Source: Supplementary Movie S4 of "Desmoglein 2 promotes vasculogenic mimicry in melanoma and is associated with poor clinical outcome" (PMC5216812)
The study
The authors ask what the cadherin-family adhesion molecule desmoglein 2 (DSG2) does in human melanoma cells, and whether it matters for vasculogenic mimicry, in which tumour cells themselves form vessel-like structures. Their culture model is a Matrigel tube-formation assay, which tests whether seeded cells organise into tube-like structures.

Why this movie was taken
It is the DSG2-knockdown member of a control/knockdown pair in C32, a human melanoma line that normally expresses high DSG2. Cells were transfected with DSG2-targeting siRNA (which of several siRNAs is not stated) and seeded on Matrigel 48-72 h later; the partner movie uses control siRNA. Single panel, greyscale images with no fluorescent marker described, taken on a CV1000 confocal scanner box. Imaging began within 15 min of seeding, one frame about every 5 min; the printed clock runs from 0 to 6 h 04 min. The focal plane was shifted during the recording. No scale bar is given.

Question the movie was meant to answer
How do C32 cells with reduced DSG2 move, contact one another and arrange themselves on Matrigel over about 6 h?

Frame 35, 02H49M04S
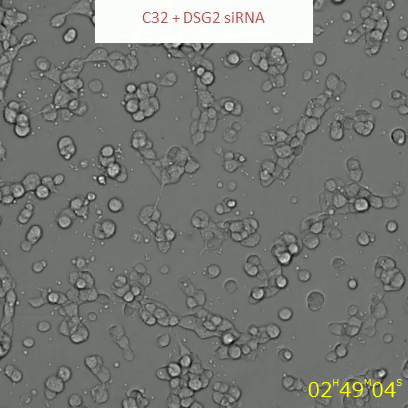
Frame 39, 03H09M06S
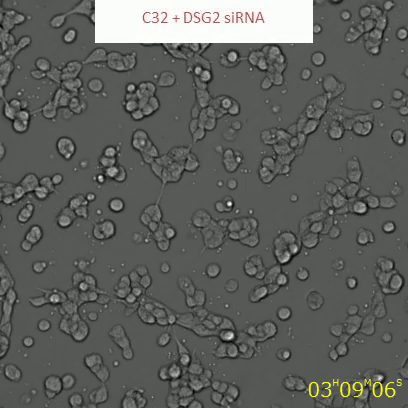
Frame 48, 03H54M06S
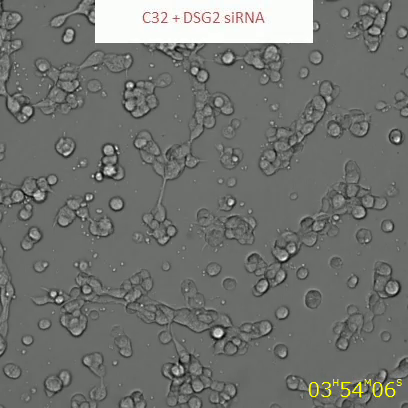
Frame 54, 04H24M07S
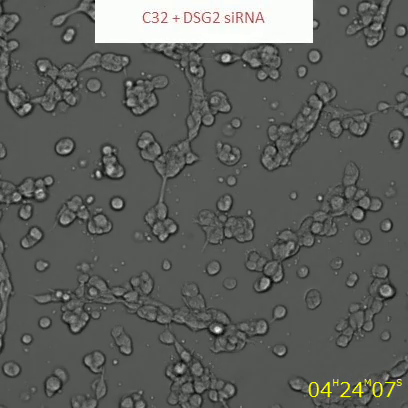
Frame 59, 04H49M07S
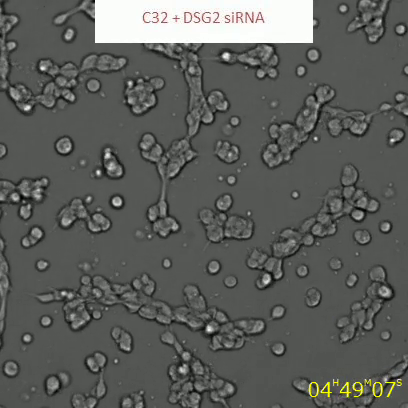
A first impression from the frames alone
A thin link holds for about two hours without shortening, then draws the knot in once cell bodies occupy it. Seen: the thread is present by 02:49 and straight and tapered by 03:54. The knot it reaches stays at nearly the same place until about 04:49, although it compacts. Only after about 04:54, as stretched cells fill the strand, does the knot move visibly toward the cluster. By 06:04 the cells have bunched at both ends and left a narrow waist. Established: thin protrusions often carry little myosin, while cell bodies and cortex carry more. Inference: making a link and contracting it may be separate steps, with the thread first acting as a track and only later as a contractile cable. The late bunching resembles pearling of a column under surface tension. The notes describe each stage but not this delay.

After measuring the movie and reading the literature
Melanoma cell link holds, then shortens
In one of five links measured between clumps of melanoma cells, a thin thread held its length for about 80 minutes and then shortened, beginning while still thin and going faster once stretched cells filled it, resembling a bridge-then-pull sequence already described for melanoma clumps in Matrigel.

When tumour cells organise on Matrigel, thin protrusions join clumps and may become cords. The first reader proposed that one link stayed passive for two hours and contracted only after cell bodies entered it. Testing that cause needs myosin imaging, beads and laser cutting, none possible here. The test of repetition that was possible came out 1 of 5 links.

For that one link, the hold and the approach are real. The knot's top cell lies 54.2 px from the upper cluster at 02:49, 56.6 at 03:49, 53.1 at 04:49 and 41.3 at 06:04. Distances between landmarks matter because single cells nearby drift up about 6.5 px. In 5 of 5 knot-to-cluster pairs the fitted turn is between 04:09 and 04:44 (bootstrap for three). The strand is mostly 3-5 px wide until frame 51 and 8-9 px only at frame 61, so closing starts before visible filling. A focus jump at frame 60 blurs that comparison, and a cell is already narrowing into the thread from about frame 52.

Measures disagree on a later speed-up. Closing about doubles for the top and bright cells, but rises only from 7.1 to 9.6 px/h for the lower knot. In drift-corrected position the lower knot does not speed up after filling (6.6 then 6.8 px/h), whereas the knot's bottom edge, bright cell and debris-relative top cell break late, at 05:19, 05:09 and 04:54. Before moving as a unit the knot compacts, its top and lower cells closing from 31.8 to 20.5 px.

Other links give no rule. Two of two control bridges stayed thin and lengthened. The right link shortened from about contact with a thin waist. The bottom link dropped about 3.6 px near the focus jump as a cell body entered, then held. Three of three well-tracked strands elsewhere shortened throughout, so general contraction is a serious rival.

The source text, Figures 4 and 5 and the supplement text returned contain nothing on link ageing. Melanoma aggregates in Matrigel are known to be joined by a projection along which cells extend, thicken a cable and contract it, with movement before cable formation in one example (PMC5338862); other tumour lines do likewise (PMC4366230).

This is one modest further example of bridge, thicken and contract. Seen: hold, closing, widening. Untested: contraction itself, its cause, and any role of DSG2.

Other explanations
(1) General contraction of gel and clusters, link incidental, about 25%. For: in 3 of 3 adequately tracked strands elsewhere, length falls throughout (137 to 96, 111 to 68, 223 to 173 px) and foreground area falls from 59,604 to 50,928 px; break fits for those strands (04:39, 04:54, 03:59) lie near the same period. Against: this pair holds or lengthens while those shorten. 
(2) The knot's top cell crawls into the strand and its neighbours follow by adhesion, no contractile cord, about 15%. For: the top cell is the one entering, so its distance is not independent of filling. Against: the knot then moves as a unit and debris outside it moves. 
(3) Drift or focus artefact, about 5%: landmark distances cancel drift, and the main breaks are not at the focus jumps; the apparent width at frame 60 may still be affected. 
(4) Late pearling under surface tension: not tested. A waist at frames 70-74 also fits cells meeting end to end.

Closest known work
Nearest: PMC5338862 (opened, passages read). Melanoma aggregates in 3D Matrigel: a projection joins two aggregates, cells extend along it, the cable thickens, then contracts and pulls the small aggregate into the large one (Figs 6, 7; Fig 7C thickening 0-7.5 h, contraction 7.5-8.3 h). In Fig 6 the small aggregate began moving before cable formation. Same: tumour type and order of events, including early movement. Different: cells embedded in 3D, later times, no DSG2 knockdown. Left as new: the tracked timing of one such link in C32 cells on Matrigel with DSG2 reduced. 
PMC4366230 (opened, passages read): contact, cable, thickening and contraction between tumour-cell aggregates in Matrigel (breast and other lines). 
PMC6834294 (opened, passages read): Matrigel patterning reflects myosin II contractility; cells and gel move together. 
PMC6327038 (opened, passages read): endothelial cells pull and gather Matrigel during network assembly. 
PMC8254274 (opened, passages read): C32 vasculogenic mimicry at 6 h; no bridge dynamics in passages read. 
PMC7511357 (not opened, abstract opening): gap-bridging protrusions with actin devoid of myosin II activity; a lead only.

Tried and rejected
Mask-based link length: faint thread not segmented before frame 47 and knot top edge jumps with the width threshold; landmark tracks used instead. First mask threshold failed. One script failed on syntax, rerun. Whole-field registration mixes drift with real contraction; single cells used, but they disagree by several pixels across the field, and the local drift rests on only two. Two comparison tracks (match 0.23-0.35) are too weak to count. Link tracks have low minimum scores at one end: right 0.59, bottom 0.57, control horizontal 0.30; the control bridges were also checked by eye. Filling of comparison links was judged by eye, not measured.

